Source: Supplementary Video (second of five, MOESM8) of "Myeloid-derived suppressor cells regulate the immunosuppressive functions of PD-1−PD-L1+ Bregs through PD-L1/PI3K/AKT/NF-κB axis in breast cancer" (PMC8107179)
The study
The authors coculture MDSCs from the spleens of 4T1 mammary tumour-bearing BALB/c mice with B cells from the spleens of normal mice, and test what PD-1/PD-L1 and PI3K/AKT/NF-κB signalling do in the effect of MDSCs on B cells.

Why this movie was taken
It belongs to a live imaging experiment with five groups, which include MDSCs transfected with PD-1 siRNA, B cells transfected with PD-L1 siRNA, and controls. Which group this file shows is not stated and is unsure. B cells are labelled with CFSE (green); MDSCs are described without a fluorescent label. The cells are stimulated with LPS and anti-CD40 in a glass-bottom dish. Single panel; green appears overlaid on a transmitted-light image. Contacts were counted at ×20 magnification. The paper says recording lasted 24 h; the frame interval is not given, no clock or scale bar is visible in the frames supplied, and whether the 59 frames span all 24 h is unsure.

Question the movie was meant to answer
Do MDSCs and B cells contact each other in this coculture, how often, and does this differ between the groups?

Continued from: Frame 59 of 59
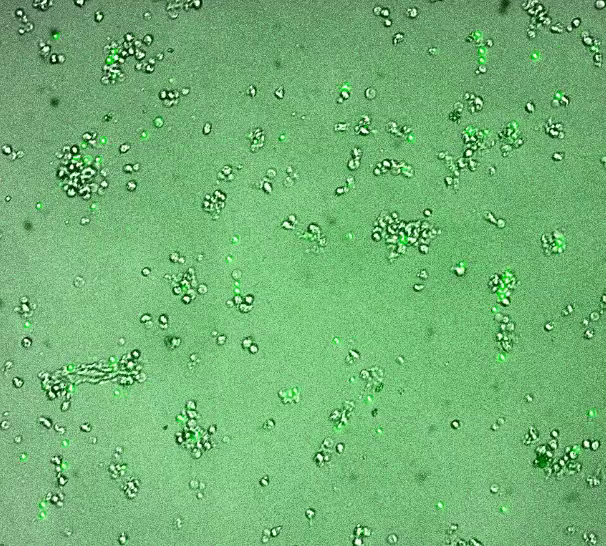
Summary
B cells loaded with CFSE and unlabelled cells, presumably mostly MDSCs, meet in two ways: fluid drift carries weakly held B cells, nearly always in one direction, and crawling or pulling cells make contact against that drift. No clock is visible, so times are frame numbers. At frame 1 the cells are already partly clumped. By frames 3–5 contacts are both forming and failing, and from frame 12 some cells move against the drift. Clumps then pack, loosen, split and rejoin (frames 16–36), consistent with dynamic adhesion and actomyosin pulling, although neither molecule is imaged. The central clump keeps a B-cell core through frame 59, and the upper-left clump keeps B cells at its flank while individual members may change. B cells line up beneath the right-hand clumps by frame 41 and still cluster there at frame 59. The share of tracked B cells moving more than about half a cell width per frame falls from over a third in the first 20 frames to about a sixth in the last ten, which fits growing capture and anchoring, though slackening flow would look the same. Single-cell encounters are often brief, yet one B cell travels against the drift with unlabelled partners (frames 42–59). Overall, contact remains a shifting balance of arrival, retention and loss.

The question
This movie answers the question in part. B cells and unlabelled cells clearly come into apparent contact, and often: contacts are present at frame 1 and recur throughout. Some last, as in the central and upper-left clumps (frames 1–59), a B cell that stops on the cord's upper edge, where one stays (frames 25–59), and the B cell moving against the drift (frames 42–59). Others are passing, as at frames 12, 26 and 43–46, so counting touches would overestimate binding. I cannot give a rate, because the frame interval is unknown and not every B cell could be followed; nor are the unlabelled cells proven MDSCs. The movie cannot show whether contact differs between groups or depends on PD-1/PD-L1, since its own group is unknown. The study's four other videos do not settle this: cells hardly change place in two and rearrange in two, but neither their groups nor their time scales are stated.

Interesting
1. B cells persist as foci and strings while unlabelled neighbours exchange around them (central clump throughout; right-hand queue, frames 41–59). B-cell homotypic adhesion may organise mixed clumps. I am fairly sure of the pattern, unsure of the cause: in other work anti-CD40 with IL-4 gives dense B-cell aggregates but LPS alone only loose ones (PMC5410582). Test: block LFA-1 or ICAM-1, with both cell types labelled.

2. The lower-left cord keeps long, parallel strands between its two cellular ends while it bends and swings (frames 1–59), and left of centre drifting B cells stop in a nearly straight file across the drift, most with no visible partner (frames 50–59), as if caught on something unseen. The strands could be elongated cells, a splenic matrix fragment, or DNA released by granulocytic MDSCs; 4T1-bearing mice show raised extracellular DNA and their tumour exosomes induce neutrophil DNA traps (PMC5526939). The strands and the file are clear, but their nature is a guess. Test: stain for DNA, citrullinated histone, collagen and actin, and add DNase.

3. One dark, diffusely CFSE-positive body, larger than most B cells, stays with the lower-right clumps (frames 1–59), with more CFSE-channel signal than equally dark unlabelled cells. It could be a dying B cell, a phagocyte holding CFSE material, or an out-of-focus cell or debris. Confidence is low. Test: confocal z-stacks with viability, CD11b and lysosome dyes.

